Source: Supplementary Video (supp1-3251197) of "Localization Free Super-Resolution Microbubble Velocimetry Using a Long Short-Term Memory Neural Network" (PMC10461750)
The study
The authors train a neural network (Deep-SMV) on simulated microbubble flow so that it turns contrast ultrasound data directly into maps of blood velocity, without locating and tracking single bubbles. They test it in flow phantoms, chicken embryo membranes and mouse brain.

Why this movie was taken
It most likely accompanies the flow analysis of the chorioallantoic membrane (CAM), the surface vascular membrane of a chicken embryo kept ex ovo; the file has no descriptive caption. Microbubble contrast agent (70 µL DEFINITY) was injected into the CAM vessels and imaged from the side at 20 MHz, 1,000 ultrasound frames per second, in acquisitions of 1,600 ms. This is a single panel of network output, not raw ultrasound. Orange means flow toward the transducer and blue flow away from it; brightness presumably follows estimated speed. No clock, scale bar or colour bar is visible in the frames supplied, and the time step between movie frames is not stated.

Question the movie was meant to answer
How do estimated blood flow speed and direction behave over time in different vessels of the membrane?

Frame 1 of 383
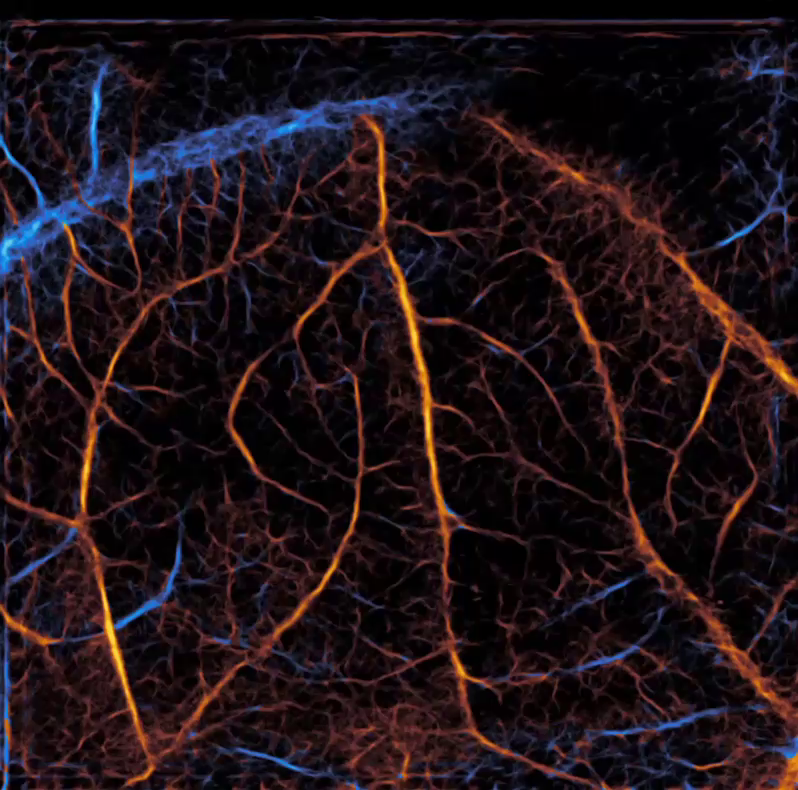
The chorioallantoic membrane is the chick embryo's breathing surface. The embryonic heart pumps oxygen-poor blood out through allantoic arteries, which branch to feed a dense capillary plexus where gas exchange occurs, and veins return the oxygenated blood. Injected microbubbles stay inside these vessels and travel with the blood, so their motion reports its flow. The experiment asks how speed and direction vary over time. Arteries near the heart's output should pulse most, while capillary resistance and vessel compliance usually damp the pulse before it reaches veins.

At this moment the membrane is perfused, with flow estimated in large conduits, branching trunks and a faint fine mesh. The trunks are brightest, consistent with faster flow than in the dim mesh, which probably mixes slow microvascular flow with reconstruction noise. The large arching vessel carries flow away from the transducer in one limb and toward it in the other. If this is one vessel, blood need not be reversing, because a steady stream changes sign as it rounds the bend, and its signal fades at the apex, where it runs across the beam. Most trunks beneath the arch flow toward the transducer. One frame cannot show pulsatility, so arteries and veins remain unassigned.

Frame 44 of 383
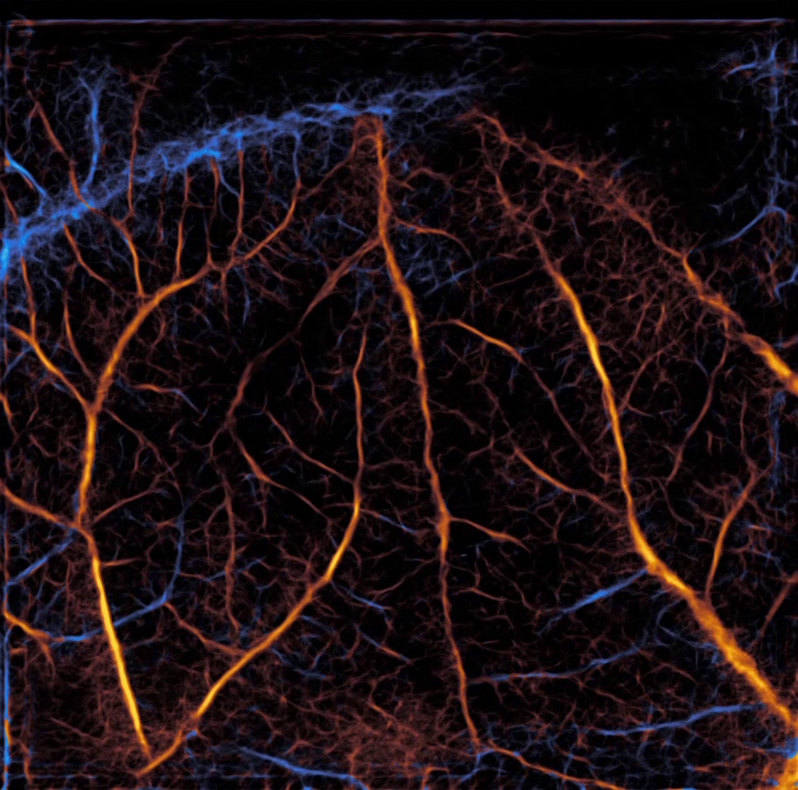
Flow shifts between two sets of vessels that interlace across the membrane. The central trunk and its curving side branch are fastest in about the first 10 to 15 frames, then slow to dim by frame 44, while the arch they hang from also weakens. The flanking trunks do the opposite: the right one falls to a minimum near frame 15, stays slow until about frame 35, then accelerates steeply, and the left and lower-middle trunks surge with it within a few frames. Side vessels joining the right trunk recover with it. No trunk changes sign, so this is modulation of forward flow.

The central tree branches away from the arch and the flanking trees toward the opposite side, so these are probably interdigitating arterial and venous trees, as is typical of this membrane (PMC6303259), with the heartbeat driving them at different phases. Shared flow direction fits one tree distributing blood and the other collecting it, but which is arterial depends on the transducer's side, which is not stated. Passing bubble clusters could contribute, and no cycle has yet repeated.

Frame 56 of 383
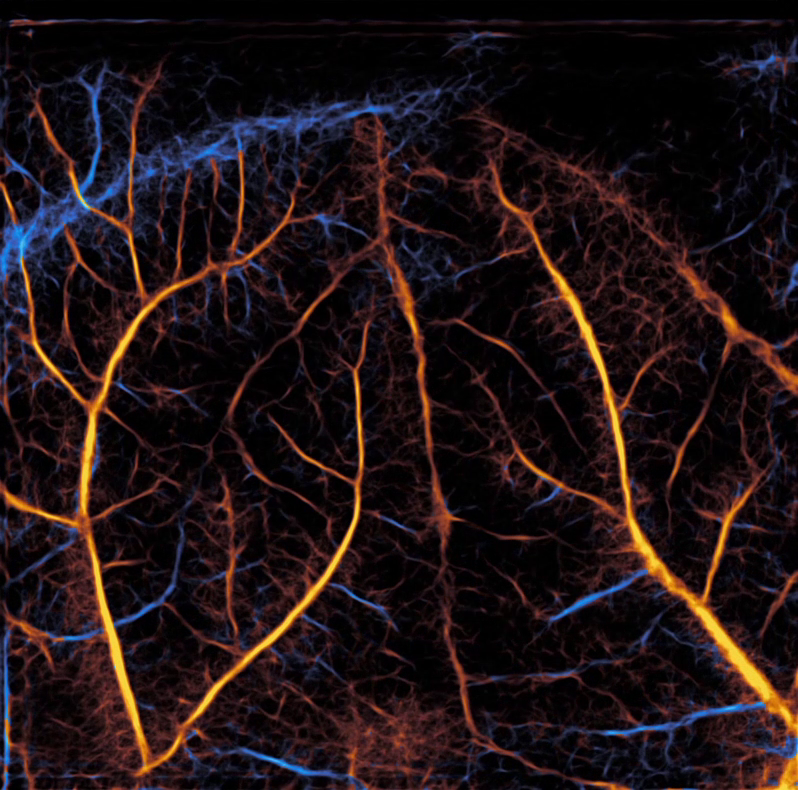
The flanking trees surge together while the central tree and the arch sink to their trough near frame 50, so the opposed phases seen earlier widen into a near-complete exchange. The right trunk accelerates until about frame 50, and the left and lower-middle trunks climb to similar brightness. The fastest trunks then reach the brightest shade displayed, so their true peak may be higher and sharper than the plateau suggests. The rise reaches their thin ends near the arch and their side vessels. By frame 56 the central trunk is just turning upward while the flanking trees are still fast, so the two trees are offset in time rather than exactly opposite.

Side vessels on the right trunk strengthen whether they carry flow toward or away from the transducer. Their opposite signs fit vessels leaving the trunk at different angles within one tree, all feeding it or all fed by it. A shared pressure pulse therefore explains the surge better than chance bubble passage. So large a swing would suit arteries, with the lagging central tree venous, but damping may be incomplete in embryonic veins, so this assignment remains a guess.

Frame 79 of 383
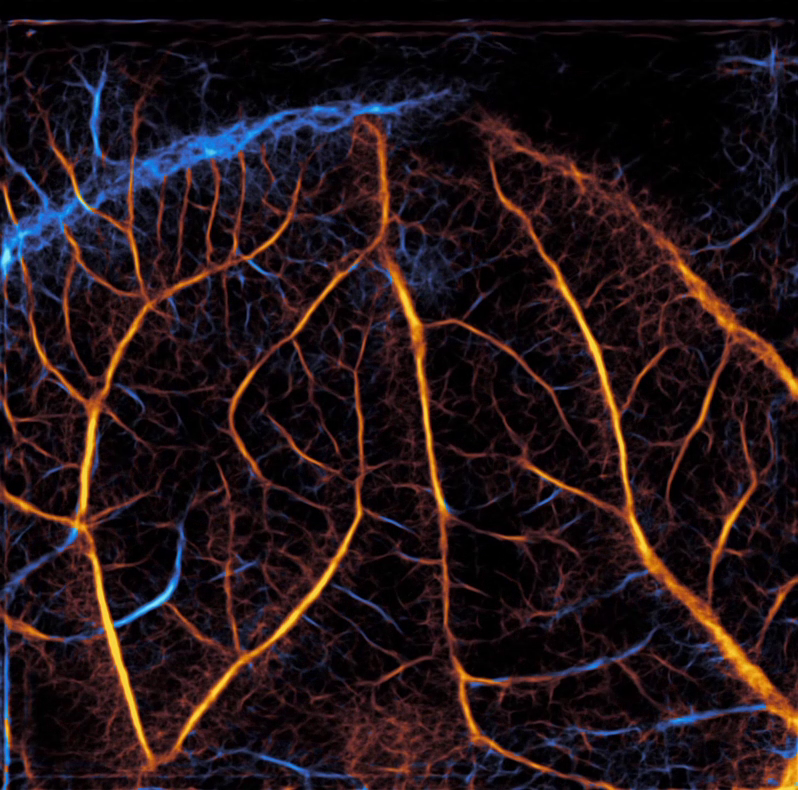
The central tree and the arch now re-accelerate together while the flanking trees are still near their peak, and only afterwards do the flanking trees ease, so the exchange reverses with an overlap. This return supports rhythmic drive by the heartbeat over passing bubble clusters. The central trunk is about halfway back by frames 61 to 70, and by frames 71 to 79 its side branches have strengthened too. The flanking trees hold a plateau until about frame 75. The lower-middle trunk's thin upper end fades earlier, and the right trunk's wide lower part is easing by frame 79.

A curved vessel near the left trunk, carrying flow away from the transducer, speeds up with the central tree although it lies among vessels of the flanking tree. It probably crosses the left trunk without joining it and belongs to the opposite tree.

The flanking upstroke was the larger and steeper: the right trunk rose from slow to its plateau in about 15 frames, whereas the central trunk recovers over about 25 and starts later. This supports my guess that the flanking trees are arterial and the central tree venous, but does not prove it. Forward flow never reverses in the trunks.

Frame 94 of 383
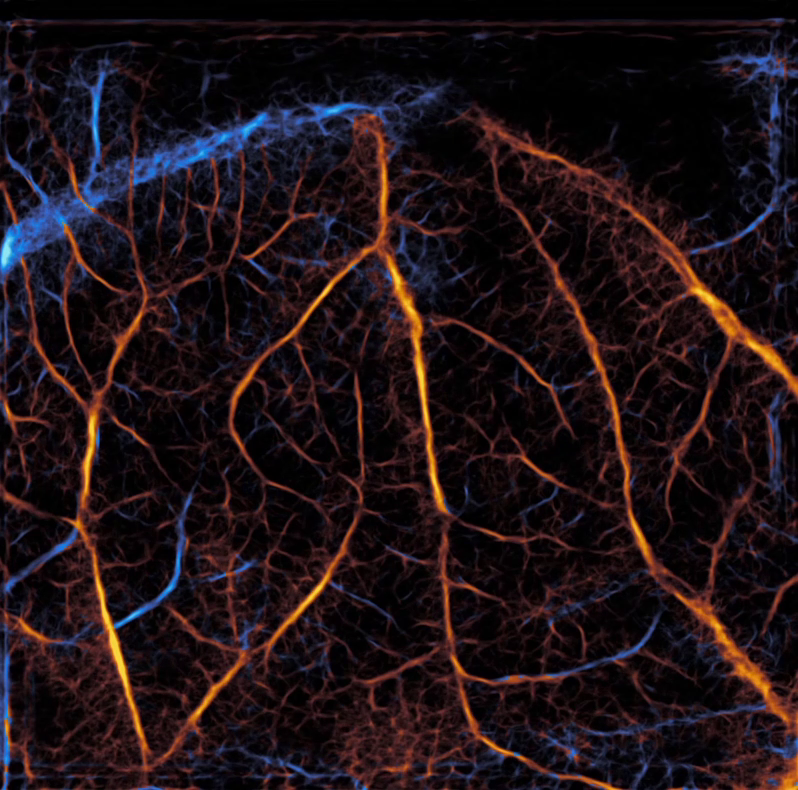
The flanking trees keep decelerating while the central tree holds near its high level, so the exchange that began before frame 79 is now well advanced. The right trunk and its side vessels slow step by step, as do the upper left trunk and the lower-middle trunk. The arch's right limb strengthens, whereas its left limb changes unevenly. The flanking trees' thin ends fade most and their lower trunks stay faster, probably because each wide stem carries the flow of many branches. Thin vessels may also drop below what the network can resolve.

The curving vessel at the foot of the central trunk keeps flowing as the right trunk's neighbouring side vessels fade, so it probably belongs to the central tree. Its sign change along its length fits a bend. The curved vessel beside the left trunk eases from a peak near frame 80, but the central trunk's foot eases too, so it can still belong to that tree.

The flanking trees' gradual decline after a steep rise has the shape of an arterial pulse, in which stretched walls keep driving flow after the beat, but arterial identity remains unproven.

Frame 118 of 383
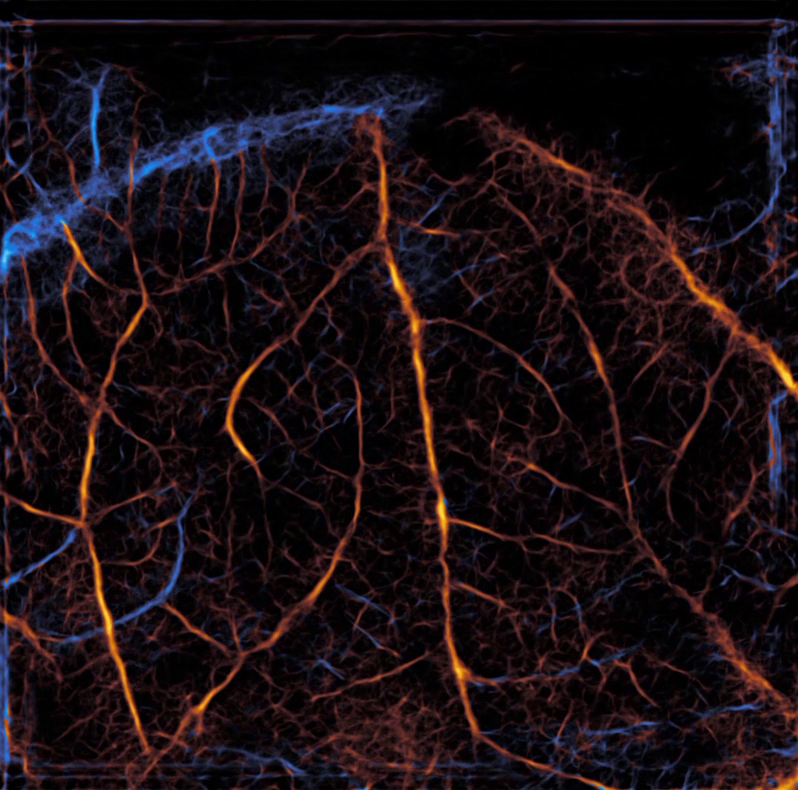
The right trunk slows almost to its early trough while the central trunk keeps fast flow, so the two trees are again far out of step. The right trunk's thin upper end fades first and its wide lower part follows by frame 118. It was last this weak near frame 15, so one cycle probably spans about 100 frames, if this is the new minimum. The lower-middle trunk also slows, but the left trunk loses less.

Within the central tree, fast flow shifts away from the arch. The side branch dims near its origin while its bend brightens, and the trunk's lower half peaks near frame 104 before easing, as both arch limbs weaken. Parts of this tree therefore do not rise and fall as one, and uneven bubble supply probably adds to the pulse. This order does not show which way the blood runs, because a pulse can travel with or against the flow.

The curving vessel at the central trunk's foot now breaks up, but the foot itself also slows, so the vessel may still belong to the central tree.

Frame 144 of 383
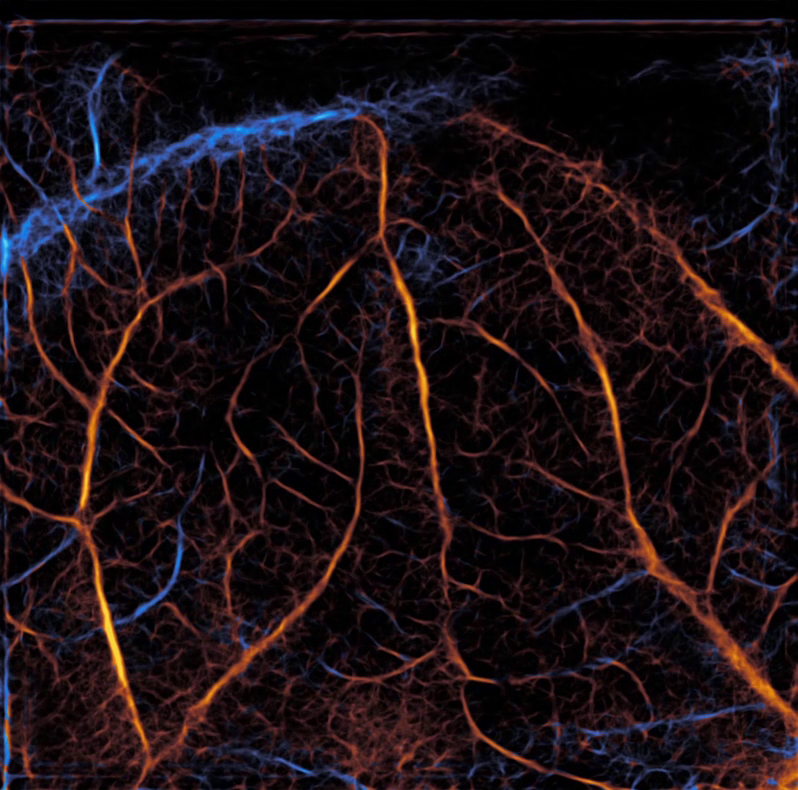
The flanking trees pass through their trough and surge again while the central tree slows in part, so the exchange between them repeats, strengthening the case for heartbeat drive. The right trunk keeps fading until about frames 127 to 131, so its minimum comes after frame 118. It then accelerates sharply from about frame 136 to 144, with the left and lower-middle trunks and the side vessels feeding or fed by it. The steep rise was under way near frame 37 on the previous beat and near frame 141 on this one, so a beat spans about 105 frames.

The right trunk's narrow upper part and its wide lower part gain speed together, within a few frames. That is expected if a pressure wave, which outruns the blood, crosses this short stretch almost at once; a model of umbilical arteries behaves this way (PMC13607996). In the central tree, the trunk's lower half slows while its upper half stays fast, and the side branch brightens near its origin but not at its bend. This may be an uneven run-down or the start of a new pulse, and arterial identity remains unproven.

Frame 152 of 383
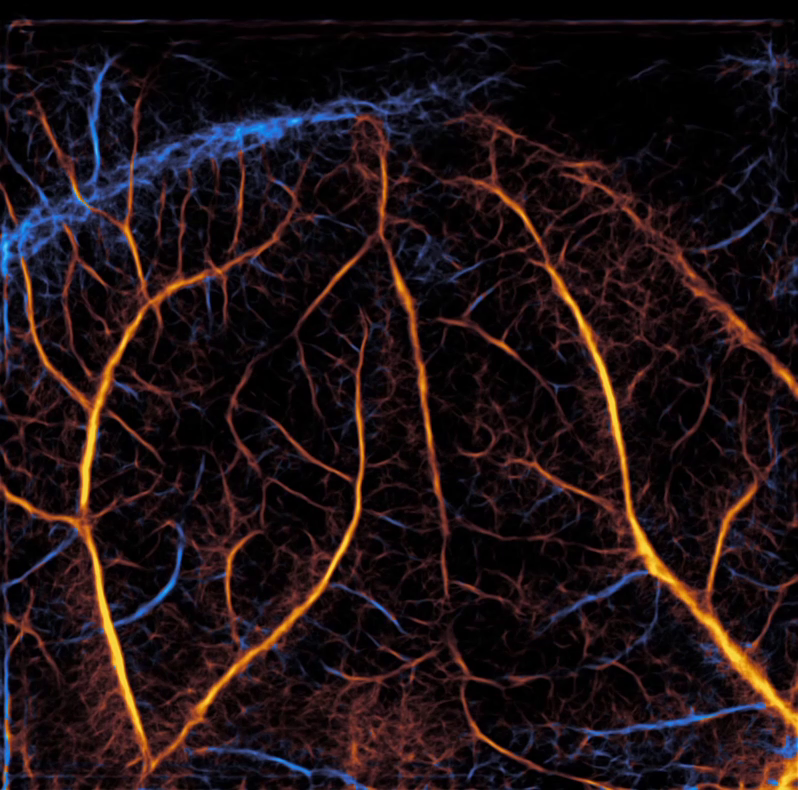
The pulse now fills the flanking trees while the central trunk decelerates along most of its length. The right trunk's narrow upper part, its junction with the side vessels and its wide lower part all climb together and are fast by about frames 149 to 152. The left and lower-middle trunks rise with them, and their thin vessels near the arch become continuous again, probably because flow there climbs back above what the network can resolve. So near-simultaneous a rise along three trunks fits one pressure pulse reaching them all, rather than bubbles filling them in turn.

The middle and bend of the side branch weaken with the central trunk and the arch's right limb, but the side branch keeps its speed near its origin and the arch's left limb changes little. A new central pulse has not appeared.

If the movie spans one 1,600 ms acquisition evenly, a 105-frame cycle lasts about 440 ms, or about 137 beats per minute. That is plausible for a cooled embryo: in other work, rates below 160 accompanied membrane temperatures under 34 °C (PMC10188421). Trunk flow stays forward.

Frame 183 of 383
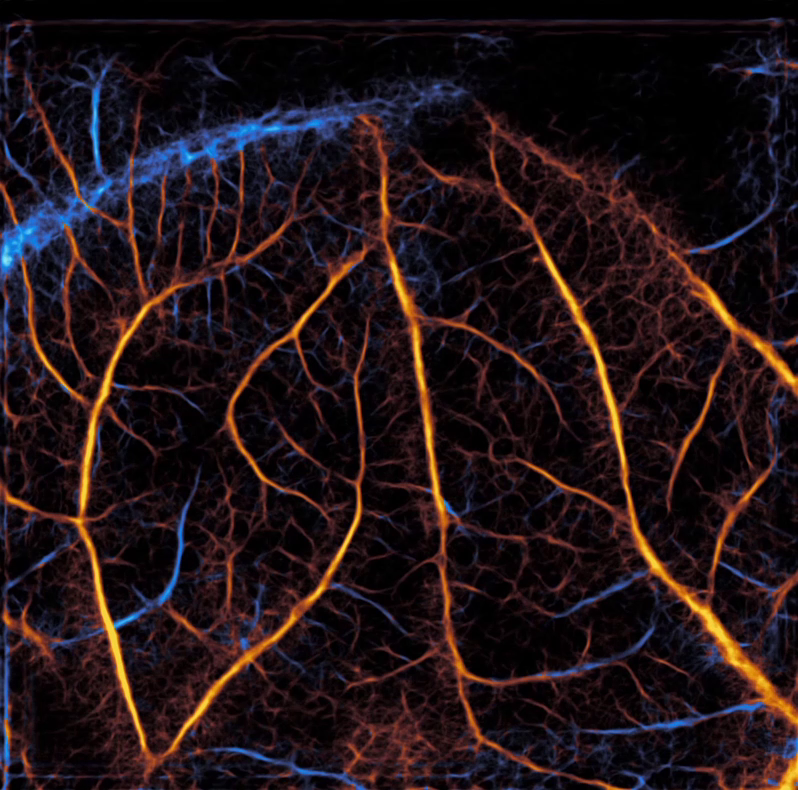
A new pulse enters the central tree while the flanking trees are still near their peak; they start to slow only from about frame 175. The central trunk regains speed from about frame 158 and is halfway back along most of its length by frames 162 to 173. Its side branch strengthens near its origin and at its bend by about frame 167, and between them by frame 178. The trunk's foot is fast again by frame 173. The lower trunk recovers as early as the stretch near the arch, so the pulse shows no clear direction of travel along this tree.

The right arch limb and its side vessel also accelerate. The curving vessels at the central trunk's foot and beside the left trunk recover too, which supports placing both in the central tree.

The flanking trees lose speed mainly in their thin ends; their wide trunks stay fast. On both beats the central recovery follows the flanking upstroke by about 20 frames, a fifth of a cycle. That delay fits a weakened pulse passing from arteries into veins, though uneven bubble filling remains possible. Central recoveries lie about 100 frames apart, so both trees share one beat.

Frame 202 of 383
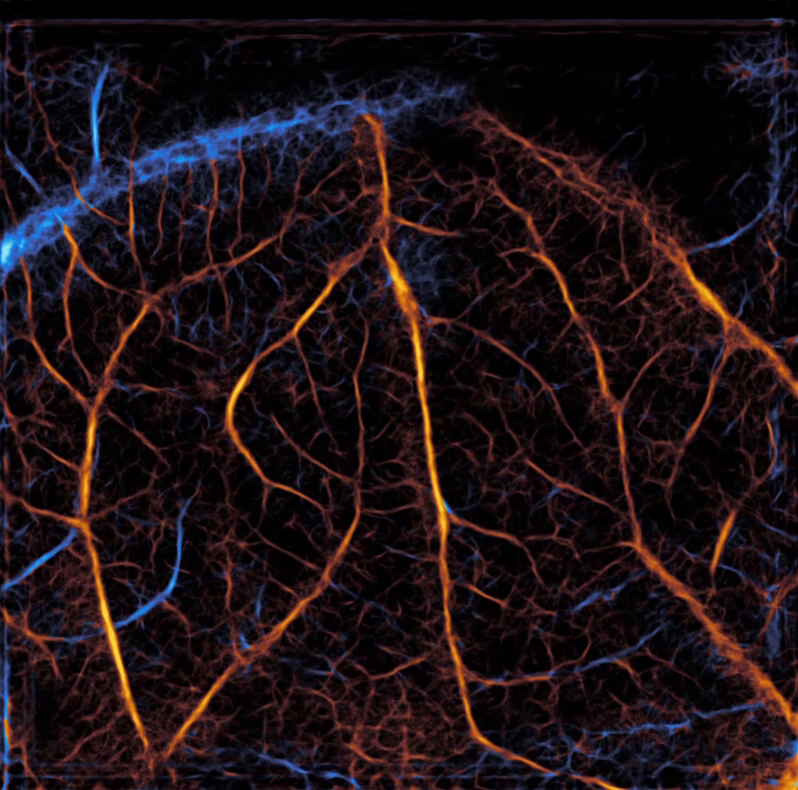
The heartbeat's fast phase moves outward through the central tree while the flanking trees slow towards another trough. The central trunk's lower half speeds up until about frame 193, its foot strengthens by frame 202, as does its small branch toward the right trunk, and within the side branch the fastest flow moves to the bend. The left arch limb weakens slightly meanwhile. This resembles the sequence seen near frame 118, so it is probably a recurring part of the beat rather than chance bubble filling alone. It need not mean that blood runs outward.

The right trunk slows along its whole length, its narrow upper part most. The left trunk again loses speed mainly in its narrow upper part. A short stretch of the side vessel beside the right trunk stays bright while the rest of that vessel and the trunk fade, probably a local bubble cluster lingering in it rather than a separate vessel.

No new upstroke falls in this interval, so the beat estimate of about 105 frames stands.

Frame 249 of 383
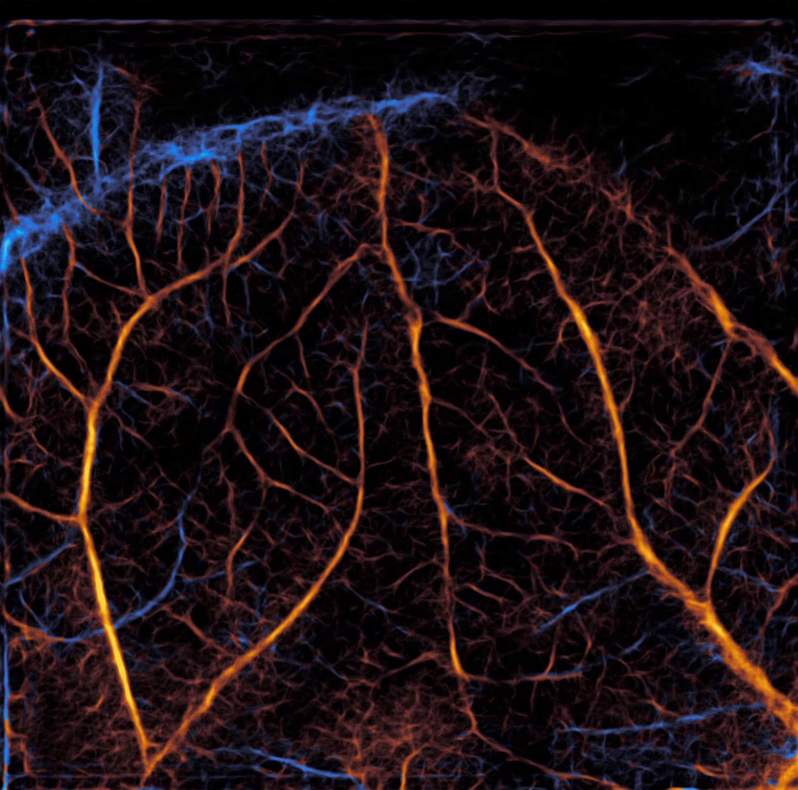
The heartbeat drives another full exchange between the two trees: the flanking vessels reach their trough and then surge, while the central tree runs down. The right trunk slows to a broken, weak stream around frames 225 to 233, recovers slightly by frame 241, then accelerates along its whole visible length by frame 249. The left and lower-middle trunks surge with it. The central trunk, its side branch and the arch's right limb slow more gradually, as does the curving vessel at the trunk's foot, which supports placing it in the central tree. The vessel beside the left trunk drops to its low point near frame 233 and is already recovering by frame 249, ahead of the central trunk.

The short vessel beside the right trunk strengthens from about frame 225, slightly ahead of that trunk, and now visibly joins it, so it is one of that trunk's side vessels. Its early recovery is probably uneven bubble filling.

Successive flanking upstrokes lie about 103 frames apart, suggesting about 140 beats per minute on the same timing assumption.

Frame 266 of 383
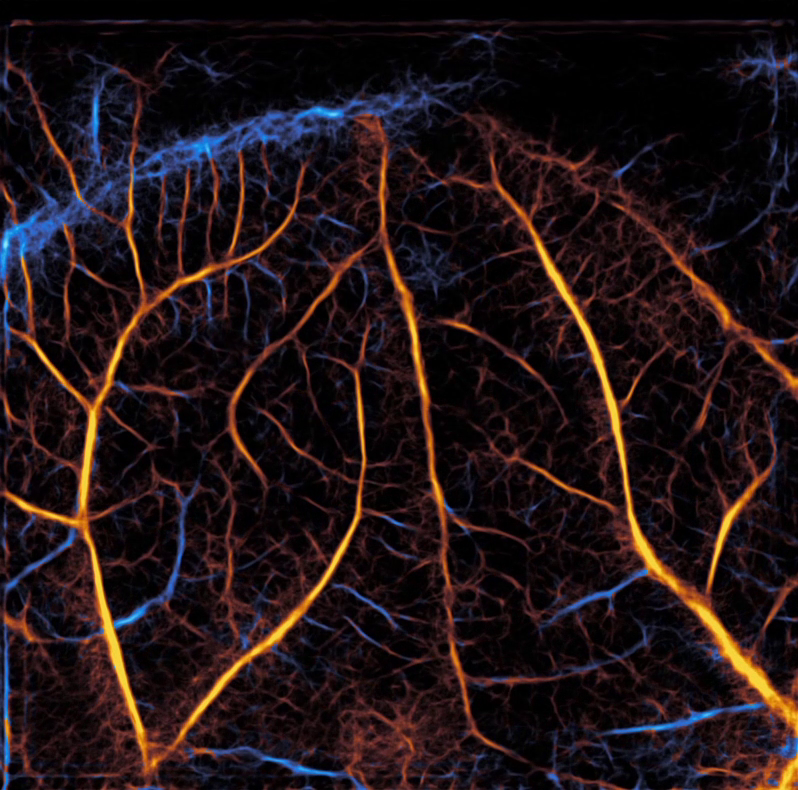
A new pulse enters the central tree while the flanking trees are still at their peak, so the two overlap rather than strictly alternate. The right trunk reaches high speed by about frame 255 and then appears to level off, partly because it reaches the brightest shade displayed. The left and lower-middle trunks and the thin vessels joining them near the arch strengthen through frame 266.

The central trunk starts to recover around frames 255 to 260, its side branch picks up near its origin and at its bend by frames 260 to 266, and a short stretch of the arch beside the trunk's root also speeds up. The trunk's lower half begins to recover too but remains slower. For the third beat running, the central tree follows the flanking upstroke by roughly 15 to 20 frames and with a smaller swing. A stronger leading pulse and a weaker trailing one fit flanking arteries and central veins, although flow direction is not yet settled.

The delay repeats from beat to beat, so both trees keep the same cycle of about 103 frames.

